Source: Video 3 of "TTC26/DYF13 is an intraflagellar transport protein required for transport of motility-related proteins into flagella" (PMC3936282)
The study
The authors ask what TTC26/DYF13 does in cilia and flagella, using mouse cultured cells, zebrafish embryos and the green alga Chlamydomonas. In zebrafish they inject antisense morpholinos against ttc26 and compare these embryos with embryos injected with a negative control morpholino.

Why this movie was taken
It is the control recording (label "Control" in the frame) for a comparison of individual cilia with ttc26 knockdown embryos. It shows a dorsal view of Kupffer's vesicle, a ciliated organ of the early embryo involved in left-right asymmetry, in a live embryo at the 8–10-somite stage. Imaging is high-speed differential interference contrast (DIC) in greyscale, with no fluorescent marker, through a 63× water objective. There is a single small panel (80 × 80 pixels). Images were collected at 1000 frames per second for 1 s, and playback is 20 frames per second (1/50 speed). The file has 1000 frames. No scale bar or clock is given.

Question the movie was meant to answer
Do cilia in Kupffer's vesicle of a control embryo move, and if so, with what pattern and how fast?

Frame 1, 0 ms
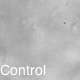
Kupffer's vesicle is a small fluid-filled sac lined by epithelial cells, most of which extend one cilium into the lumen. In other zebrafish work, axonemal dyneins slide the microtubule doublets in these cilia, and the resulting bending makes them rotate at roughly 20–40 turns per second. Because many cilia are tilted and more are packed into the anterior dorsal part, their rotation drives a net counterclockwise flow in dorsal view. That flow biases Nodal signalling to the left side at about this stage.

TTC26/DYF13 is associated with intraflagellar transport, which carries building material into cilia. This embryo received only the control morpholino, so its cilia should assemble and beat normally, giving the reference for knockdown. A 30 Hz rotation would last about 33 ms, slow enough to follow here even if only every second frame is new.

At this instant, the vesicle shows only weak refractive differences between fluid, cilia and the out-of-focus lining. A faint oblique streak in the upper part of the close-up could be a cilium lying partly in focus, but I cannot trace it from base to tip. One still frame cannot show whether any cilium is beating; that needs a structure that changes position and then returns to it periodically.

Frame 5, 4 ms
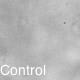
Several cilia in the vesicle are probably already sweeping, because three separate structures change place within 4 ms while the surrounding lining holds still. The refractile spot beside the paired granules edges away from them, a spot in mid-lumen fades and draws out, and the oblique streak near the upper isolated granule tilts. These changes stand well above the frame-to-frame noise, and each part moves differently, so embryo drift or lamp flicker explains them poorly. Axonemal dyneins bending each shaft through the thin DIC focal plane would produce such local changes.

At the 20–40 turns per second reported elsewhere, a cilium would cover only about 30–60° of a turn in this time, so neither direction nor frequency can be read yet. The test is whether these features return after roughly 25–50 ms.

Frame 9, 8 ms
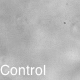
The cilium beside the paired granules is probably sweeping through the focal plane in a directed way. Its refractile feature moves steadily away from the granules to one side over about 4 ms, gaining a dark upper edge, while the granules and the surrounding lining hold still. The cilium near the upper isolated granule swings off at the same time toward the nearby edge of the field, and the mid-lumen one is reduced to a faint curved line, as if little of its shaft is in focus. Three local movements with different headings are hard to explain by a shift of the embryo.

Axonemal dynein bending each cilium would fit: the brightest feature would be the tip, or the short stretch crossing the thin DIC section. A particle carried by the fluid could look similar over so short a time, although a cilium should come back and a particle should not.

The arcs are too short to distinguish rotation from a planar beat, or to give a frequency.

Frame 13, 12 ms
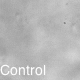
The presumed cilium by the paired granules keeps sweeping, and its path may be starting to curve. The refractile feature, which had been moving sideways away from the granules, now shifts mainly along a different direction. Its bright part and dark leading edge advance together, and the edge becomes sharper, while the granules stay put. A cilium rotating about its anchored base would change heading like this as dyneins on successive microtubule doublets become active in turn around the axoneme; the sharper edge suggests more of the shaft or tip has entered the focal plane. The cilium near the upper isolated granule has swung largely out of the field.

A larger refractile body beside the fixed oblique streak, on the other side of the lumen, barely shifts in these 12 ms. That is far too slow for a beating cilium, so it is more probably a particle suspended in the fluid.

At 12 ms a 30 Hz cilium would have completed only about a third of a turn. A curved path alone does not exclude a drifting particle, so return to the starting position remains the test, and neither beat frequency nor handedness is settled.

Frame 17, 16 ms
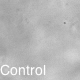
The presumed cilium keeps sweeping through the lumen, but it now appears to be tilting out of the focal plane. Its dark edge advances along the heading seen at 12 ms and, by the end, bends slightly back toward the granules' side, while its bright flank fades and only a small dark spot remains. The granules hold their positions, so the motion belongs to this structure and not to the embryo.

A tilted cilium rotating about its base would trace such an arc and lose contrast as its distal part moves up or down through the thin DIC section. That modestly favours rotation over a planar beat, although a planar beat seen obliquely, or a particle leaving focus, is not excluded.

The larger body beside the oblique streak has still hardly moved, which fits a particle in slow fluid better than a cilium. No cilium has yet been seen to return, so frequency and handedness remain open.

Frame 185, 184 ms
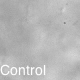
All three cilia rotate continuously, and their loops now visibly close, so the dyneins are driving true rotation and a drifting particle is excluded for these structures. The cilium by the paired granules is back at its starting place after about 40 ms and has repeated its loop more than four times since 16 ms; the one near the upper isolated granule keeps almost the same period of 39 ms, while the mid-lumen one is faster, about 32 ms. These are roughly 26, 26 and 31 turns per second, near the 30–34 Hz measured in other zebrafish embryos (PMC4980428, PMC5383854).

By the paired granules, the tip passes outward on their far side, crosses at a distance and comes back with the shaft trailing as a thin line from a fixed base beside them. That sequence is clockwise in this view, as are the sweeps of the other two. The cilium near the upper granule is lost for part of each turn mainly because its loop runs beyond the field.

The larger body by the oblique streak has meanwhile glided away along a one-way path toward the middle of the lumen. It never returns, as expected of a particle carried by the flow; the streak itself stays put.

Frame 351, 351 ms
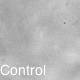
The three cilia keep rotating clockwise at unchanged rates, so axonemal drive is steady. Since 184 ms the one by the paired granules and the one near the upper isolated granule have each made just over four turns, and the mid-lumen one about five. In the last 16 ms the first carries its tip away, turns and comes back with its shaft trailing from the base; a tilted loop changes heading unevenly, so such an arc alone would overstate the speed. The second enters from the edge of the field and sweeps inward, while the mid-lumen shaft crosses low in its own loop.

The first two keep nearly the same relation to each other, shifting by only a few milliseconds, whereas the mid-lumen cilium has pulled almost two whole turns ahead of the first. Equal rates with a held phase could reflect weak hydrodynamic coupling, or coincidence.

In other work nodal cilia turn clockwise seen from tip to base (PMC4980428), so these may sit on the floor facing us, if the image is not mirrored. The particle glides on past the mid-lumen cilium, and a fainter body now follows on the same track, which suggests a steady local current.

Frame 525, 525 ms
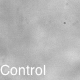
The cilium by the paired granules is still rotating after half a second on an unchanged track, as expected if its axonemal dyneins work steadily. Its sweep here nearly repeats that of the first 16 ms because about 13 whole turns have passed, again 39 ms each. The trace moves away from the granules, curves clockwise and shrinks to a fading dark spot as the tip probably tilts out of focus.

The mid-lumen cilium draws its shaft up as a bent line, then shows a bright tip that moves toward the paired granules' side and fades. It turns about every 32 ms and has made about three more turns than its neighbour since the start. The cilium near the upper isolated granule appears only late because its loop is just re-entering the field; it remains nearly in step with the first.

The particle continues its slow one-way glide below the mid-lumen loop. It covers only about three widths of the first cilium's loop per second, more than ten times slower than the ciliary tips, as expected for fluid some distance from the shafts.

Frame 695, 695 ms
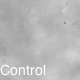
All three cilia are still rotating after about 0.7 s on the same tracks, so their axonemes show no sign of stalling. The one by the paired granules moves away from them, swings sideways, then lengthens into a dark shaft heading back into the lumen. The one near the upper isolated granule enters from the edge of the field and sweeps inward, brightening as more of it comes into focus. The mid-lumen tip shifts toward the paired granules, then its shaft bows across to the far side of its loop, so this cilium also rotates and is no passing particle.

The first two have each completed about 18 turns and the mid-lumen one about 21 or 22, which keeps their rates at about 26, 26 and 31 turns per second. The small difference between neighbouring cells probably reflects differences in cilium length, load or dynein activity.

The particle is slowing as it passes beyond the mid-lumen cilium. It reports the current only along its own track, and the flow through the whole vesicle cannot be read from one such body.

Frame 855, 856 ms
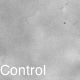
The three cilia are still rotating clockwise after about 0.86 s, so the dyneins show no sign of slowing. The one by the paired granules swings round the far part of its loop and comes back toward the lumen with its shaft trailing from the base; the one near the upper isolated granule enters from the edge of the field and curves inward.

These two have each made about 22 turns. The first is a few milliseconds further along its arc than at 695 ms while the other is at nearly the same point, but this is a small wobble around a held relation and not a growing lag. They therefore beat at closely matched rates, possibly through weak coupling in the fluid, possibly by chance. The mid-lumen cilium is plainly independent, having gained about four and a half turns on them since the start; here its bright tip shifts toward the paired granules and fades.

The particle nearly stalls for much of this interval and then begins to move again. It may have drifted into slower fluid or changed depth, since the ciliary rates do not change.

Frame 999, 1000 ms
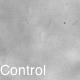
The cilium by the paired granules is still rotating after a full second, so its axonemal dyneins have kept working throughout. It has made nearly 26 clockwise turns, as has the cilium near the upper isolated granule, while the mid-lumen one has made almost 31. These rates of about 26, 26 and 31 turns per second lie close to those of wild-type Kupffer's vesicle cilia in other work (30–34 Hz; PMC4980428, PMC5383854).

In the last moments the first cilium's dark trace moves along the far side of the granules and lengthens into a shaft as it turns back toward the lumen, its contrast changing with its angle to the DIC axis. The mid-lumen shaft brightens as it crosses its loop, and the second cilium is only just coming back into the field.

The particle has resumed its glide and ends far from where it began, without having circled back, so fluid in this part of the vesicle carries material in one direction over the second. This control therefore shows regular rotation alongside slow transport. What TTC26 contributes requires the knockdown comparison.

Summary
In Kupffer's vesicle, lining cells extend motile cilia into a fluid-filled lumen. In other work, dyneins bend these cilia into rotation, and the resulting flow helps set left-right asymmetry. In this control embryo three cilia rotate throughout the second, on loops that stay in place. One is based beside the paired granules, one lies near the upper isolated granule with part of its loop outside the field, and one is in mid-lumen. The first closes its loop by about 40 ms and makes nearly 26 turns; the second keeps nearly the same time; the mid-lumen one makes almost 31. All sweep clockwise in this view. A larger refractile body, beside the fixed oblique streak at the start, glides one way through the lumen past the mid-lumen cilium for the whole second, slowing at about 0.7–0.8 s. It is probably a particle carried by the fluid, and a fainter body follows its track from about 0.3 s. The tissue shading and the cilia's loops hold still, so embryo drift does not explain these movements.

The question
The movie answers it. Cilia move, and the pattern is rotation: tips trace closed clockwise loops while shafts stay anchored at fixed bases. The mean periods are about 39, 39 and 32 ms, or about 26, 26 and 31 turns per second, steady across the recording. This is near the 30–34 Hz of wild-type vesicle cilia elsewhere (PMC4980428, PMC5383854). These rates take the file as spanning 1 s. If the distinct frames were 1 ms apart, rates would double to 51–62, above those reports; the companion ttc26 knockdown movie, read with the same clock, has its fastest strong rhythms near 16–19 per second, in line with its stated 17.7 Hz, so doubling is unlikely. Its motion is irregular, which makes that check approximate. Three cilia from one embryo do not give a population mean.

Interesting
1. The gliding body moves more than ten times slower than the ciliary tips and never turns back. It probably reports the local current set up by these and neighbouring cilia. Confidence is moderate; it could also be cell debris moving along the lining. Tracking injected beads in the same plane while imaging the cilia would test this.

2. The cilia by the paired and upper granules stay within about an eighth of a turn of a fixed relation for some 25 turns, while the mid-lumen cilium gains about five turns. The first two could be weakly coupled through the fluid, or simply share a frequency. Confidence in the held phase is moderate, in coupling low. Longer recordings, looking for phase slips, or stopping one cilium with a laser, would separate these.

3. All three turn clockwise in this view. Nodal cilia turn clockwise seen from the tip (PMC4980428), so in a true dorsal view these would face the observer from the floor; roof cilia would look counterclockwise. A mirrored image is the alternative. Confidence is low. A focal series with Arl13b-GFP, with image orientation recorded, would show which wall carries them.

